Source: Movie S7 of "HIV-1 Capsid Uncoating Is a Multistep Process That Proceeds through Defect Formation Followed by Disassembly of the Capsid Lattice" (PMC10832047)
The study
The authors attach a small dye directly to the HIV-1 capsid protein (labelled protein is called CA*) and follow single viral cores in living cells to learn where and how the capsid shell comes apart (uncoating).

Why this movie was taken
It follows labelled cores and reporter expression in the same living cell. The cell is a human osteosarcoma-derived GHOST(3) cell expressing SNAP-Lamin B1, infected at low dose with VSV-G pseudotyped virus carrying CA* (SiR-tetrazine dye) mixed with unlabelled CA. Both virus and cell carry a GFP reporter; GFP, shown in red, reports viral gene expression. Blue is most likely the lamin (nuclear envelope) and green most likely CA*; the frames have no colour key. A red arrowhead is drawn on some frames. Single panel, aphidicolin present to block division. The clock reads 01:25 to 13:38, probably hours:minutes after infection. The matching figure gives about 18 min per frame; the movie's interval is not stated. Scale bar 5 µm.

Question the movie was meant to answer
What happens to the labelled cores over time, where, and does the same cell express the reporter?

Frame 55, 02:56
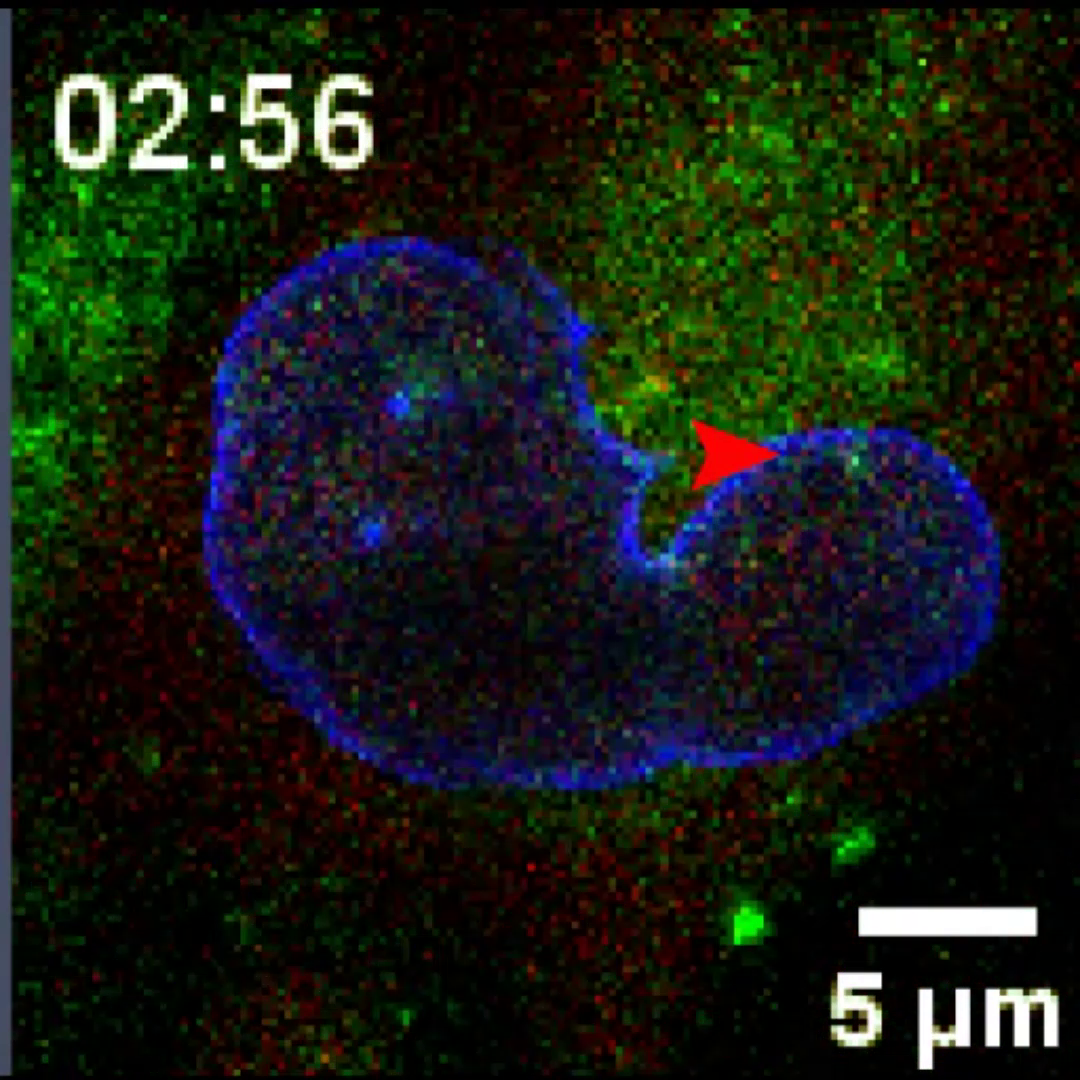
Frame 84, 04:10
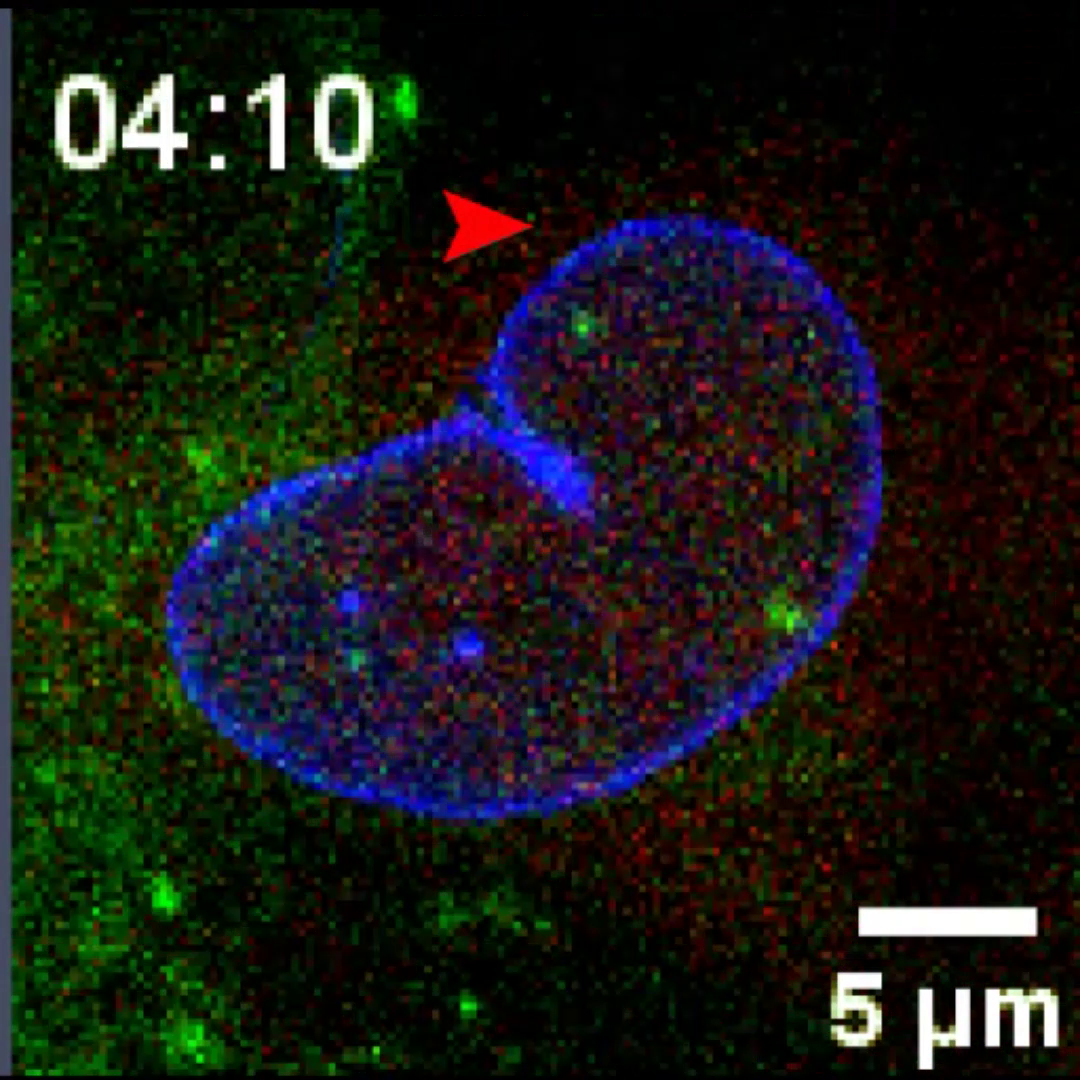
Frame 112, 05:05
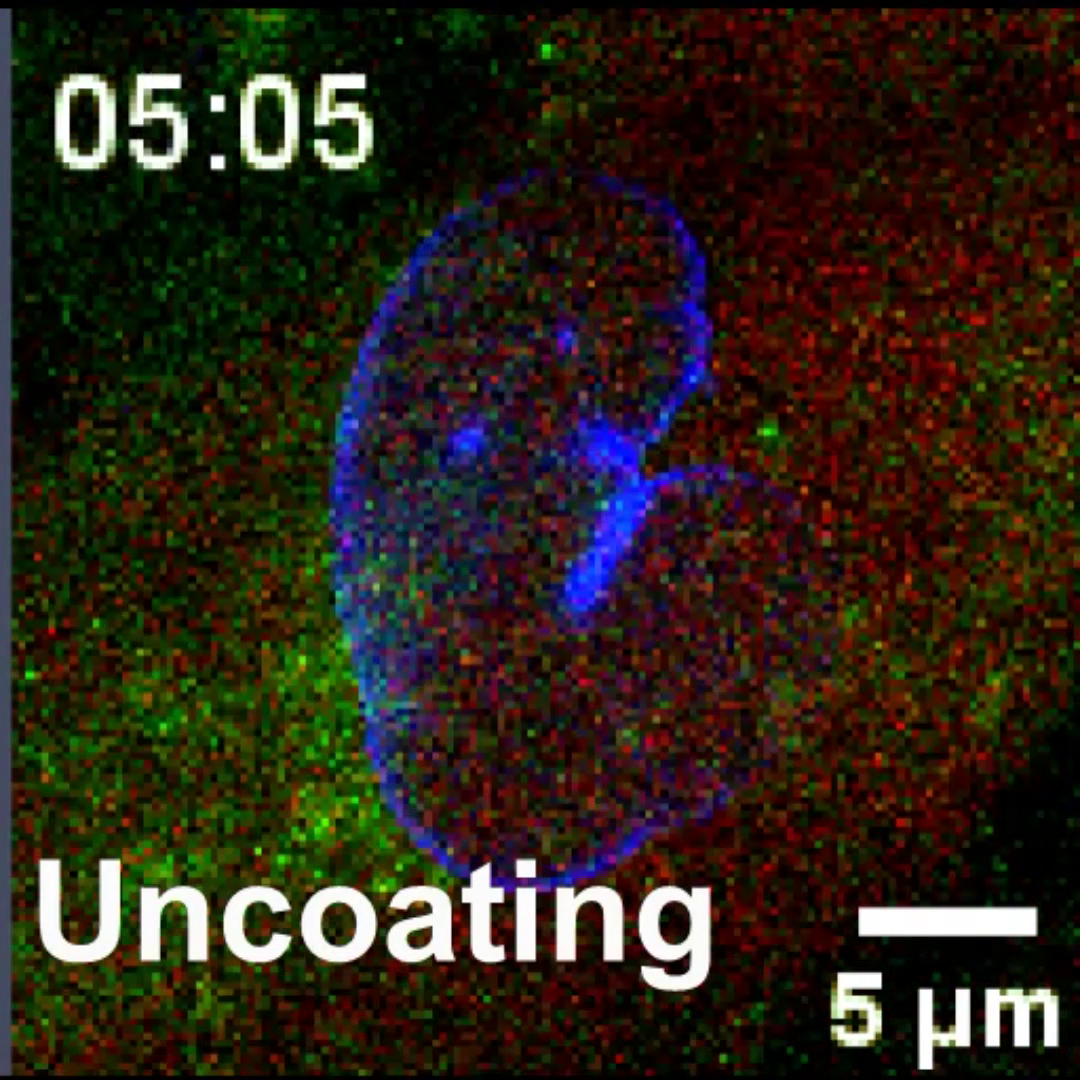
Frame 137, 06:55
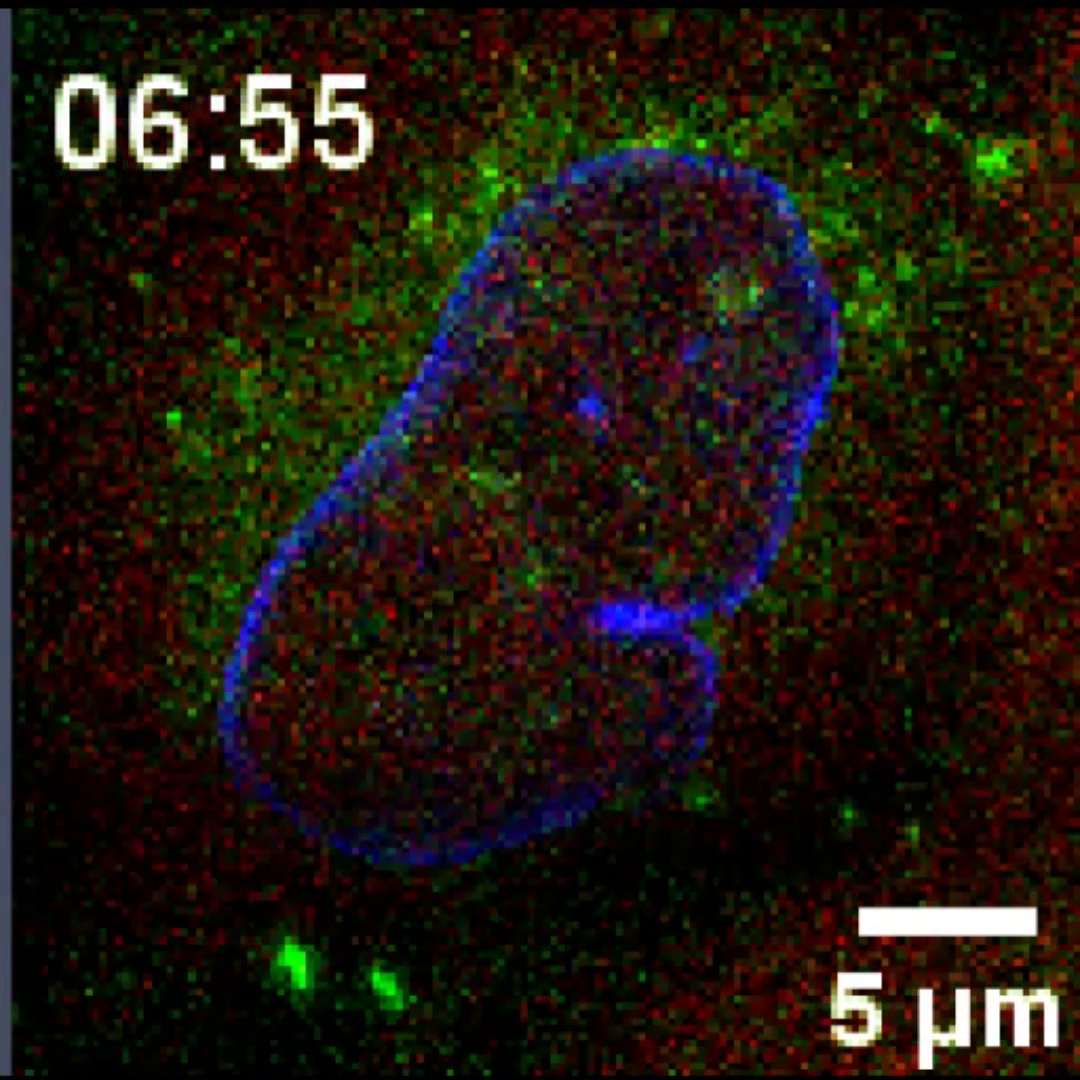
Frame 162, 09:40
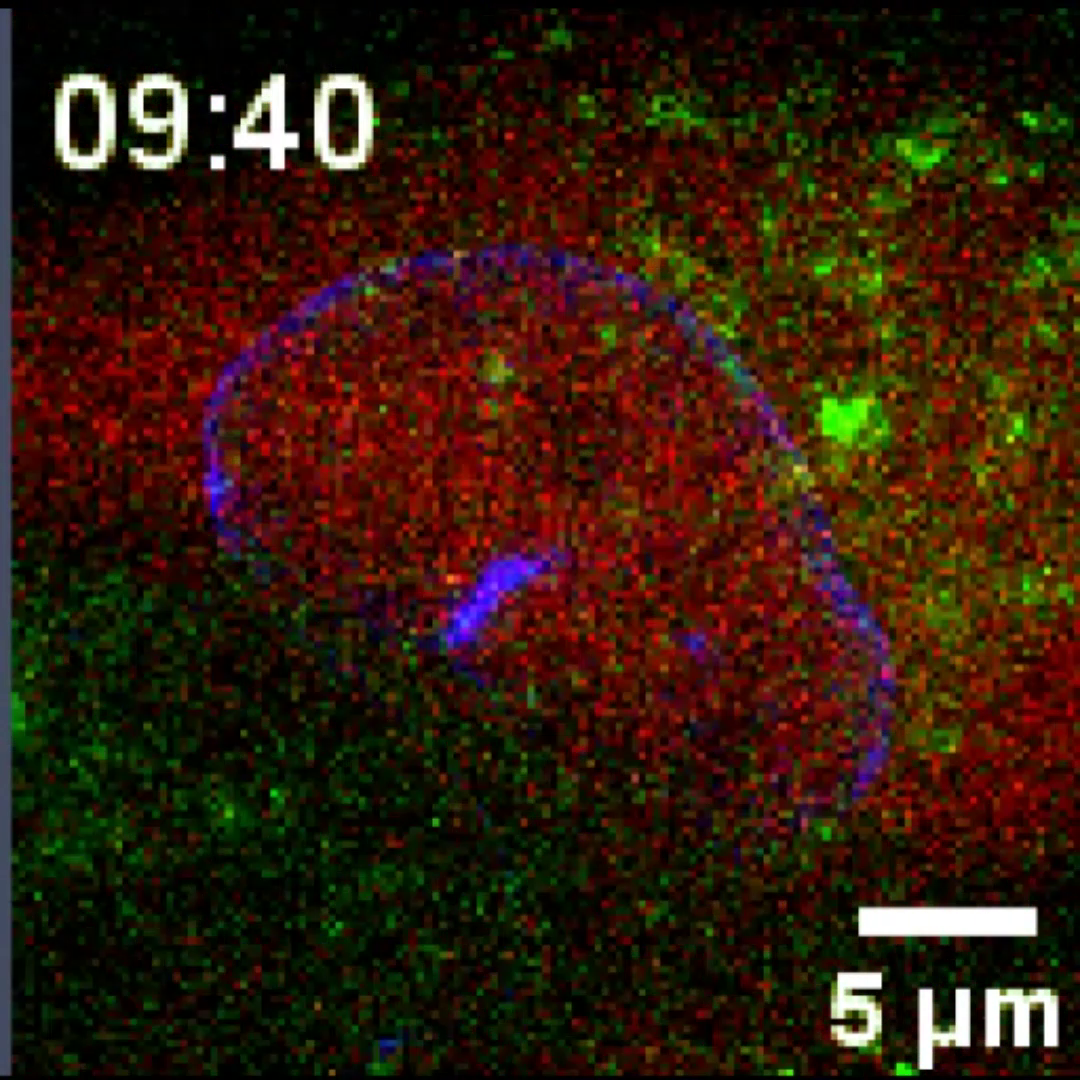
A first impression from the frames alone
The nucleus slips around relative to its cytoplasm in the same window in which the CA* core is lost. Seen: from 01:25 to 03:51 the CA*-rich cytoplasm faces the concave (fold) side of the nucleus and turns with it. Between 04:10 and 05:05 the fold swings from facing upper left, through up, to facing right, while the CA*-rich cytoplasm stays to the left and lower left, so it ends on the side opposite the fold and largely remains there through 09:40. Inference: the nucleus rotated by more than a quarter turn relative to the organelle cluster, which probably surrounds the microtubule-organizing centre. Rotation driven by dynein and LINC complexes is known in other cells. The timing brackets the first 'Uncoating' mark (04:46). Rotation could shear or rearrange chromatin around the core, or tilt the core out of the plane and imitate uncoating. The notes mention rotation but not this slip. One cell cannot separate cause from coincidence.

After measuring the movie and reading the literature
Nucleus slips half a turn against its cytoplasm
In one infected cell the nucleus and the virus-dye-rich cytoplasm beside it turned together for about two and a half hours, then slid about half a turn past each other while the tracked virus core faded; nothing here shows that the slip made the core come apart.

A large slip of the nucleus against its cytoplasm is seen in one of four GHOST-SNAP-lamin cells measured. The causal tests (motor or LINC block, many cells) cannot be run here.

Two small lamin spots inside the nucleus serve as a compass. Their spacing stays 3.2-3.9 µm from 01:43 to 05:41, so one nucleus is turning mostly in the image plane. From 01:25 to 03:33 it turns about 147 degrees counter-clockwise, and the CA*-rich cytoplasm turns about 136 degrees with it; through 03:51 the angle between them stays between -16 and -37 degrees. Then they part. By 05:05 the nucleus has swung back about 128 degrees and the cytoplasm has gone about 60 degrees the other way, a slip near 188 degrees. Ring width and cell-mask threshold do not change this. A green neighbour mainly affects 04:10, and restricting to the reporter-positive cell gives the same answer. With one image per 18 minutes, sliding cannot be told from dispersal and re-formation on the other side; the green is almost directionless at 06:00.

Three control cells show broad co-rotation: S3 (axis about 63, green about 46 degrees), S5 (axis about 43, green about 14-33, poor late masks) and S4. In S4 the relative angle never changes by more than 25 degrees in 18 minutes; in S7 single steps reach 83 and 90.

The link to uncoating is weak and not fully excluded. For it: Fig 8B shows CA* falling from about 4.2 h, when the slip starts, and in S4 a slow relative drift of about 36 degrees spans core integrity loss and CA* loss, partly where the crop cuts the cluster. Against it: a spot remains in the core's nuclear sector at 04:28, after about 124 degrees of slip, fading by 04:46; a 91-degree turn shared with the cytoplasm left the core visible; and S4 loses CA* without a large slip. Large slip is therefore not required in the one cell where this could be tested. Focus needs caution: at 05:05 the rim of the core's lobe is dim, and at 05:23 an unidentified bright punctum lies in that lobe.

The source paper mentions nuclear rotation only as a tracking nuisance; Figs 8, 4 and S9 and all supplementary legends do not measure slip. The nearest paper opened reports 'tight but flexible' nucleus-centrosome coupling in glioma cells; dynein-driven nuclear rotation is known here from citations. Organelle identity, motor and cause are untested. Verdict: a well-measured single example of a known behaviour, with probably coincidental timing.

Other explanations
1. Slip or torque promotes uncoating. For: decline begins near slip onset; S4's slow drift also overlaps its loss. Against: spot survives about 124 degrees of slip; S4 has no large slip; n=1; 18 min sampling. 0.07.
2. Tilt or focus loss imitates uncoating. For: at 05:05 the rim of the core's lobe is dimmer (80th percentile 99 vs 126; ratio also 0.83 at 03:33 and 04:28, 0.86 at 05:23), and a punctum (z 10, 2 µm inside) lies in that lobe at 05:23, about 9 µm from the core's 04:28 nuclear-frame position. Against: focus spacing constant, fading begins before 05:05, rim visible again at 05:23 and 05:41, and the authors measured projections of chosen planes from z-stacks. The punctum cannot be identified. 0.12 for a material effect.
3. Green belongs to a neighbour. A neighbour is present and matters most at 04:10, but restricting to the reporter-positive cell leaves the result unchanged. 0.05.
4. The cluster dispersed and re-formed opposite instead of sliding round. For: weak green at 04:10, a fainter patch on the fold side at 04:46, near-isotropic green at 06:00. Cannot be excluded; 0.3 as the form of the decoupling.
5. Whole-cell turn or crop rotation: excluded, as the two parts turn in opposite directions in the same images.

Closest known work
PMC3972233 (opened, passages), nearest paper opened: live C6 and U87 glioma nuclei with a centrosome marker; 'tight but flexible coupling' between nucleus and centrosome movements, dynein needed in C6. Same: nucleus and centrosomal region move together but can separate. Differs: translation on patterns, no virus, nucleus said not to rotate in the U87 example. What is left as new: only one measured half-turn slip in an infected cell, and its overlap with CA* loss.
PMC10832047 (source, opened): states nuclear rotation; no slip.
PMC2819424 (Levy and Holzbaur 2008, 'Dynein drives nuclear rotation during forward progression of motile fibroblasts'; attempted, not open): known here by cited title only; probably the closest kind.
PMC13223229 (opened at 'rotat'): HIV-1 uncoating in nuclear speckles; nuclei shifted and rotated computationally to remove motion; no relation to uncoating in the passage found.
PMC8169111, PMC9426931 (not opened, abstracts only): nuclear uncoating.

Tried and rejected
First S4 printout stopped at frame 52 (about 04:50), before its uncoating; re-run to the end, which revealed the late drift and replaced my earlier 'almost still' claim. Threshold masks failed at 02:38, 05:05, 05:23, 05:41, 06:55 and 08:26; replaced by a polar path fit. Foci not followed after 05:41. S3, S4 and S5 axes come from ellipse fits without end identity, and S5's later masks are poor (solidity 0.64-0.72). Spot candidates after 05:05 (z 5-7, one z 10) cannot be assigned. The link between cluster departure and notch closure was dropped as untested: solidity rises 0.92 to 0.96 from 03:51 to 04:10 but is already 0.946 at 01:43. Searches found no open primary paper on nuclear rotation.

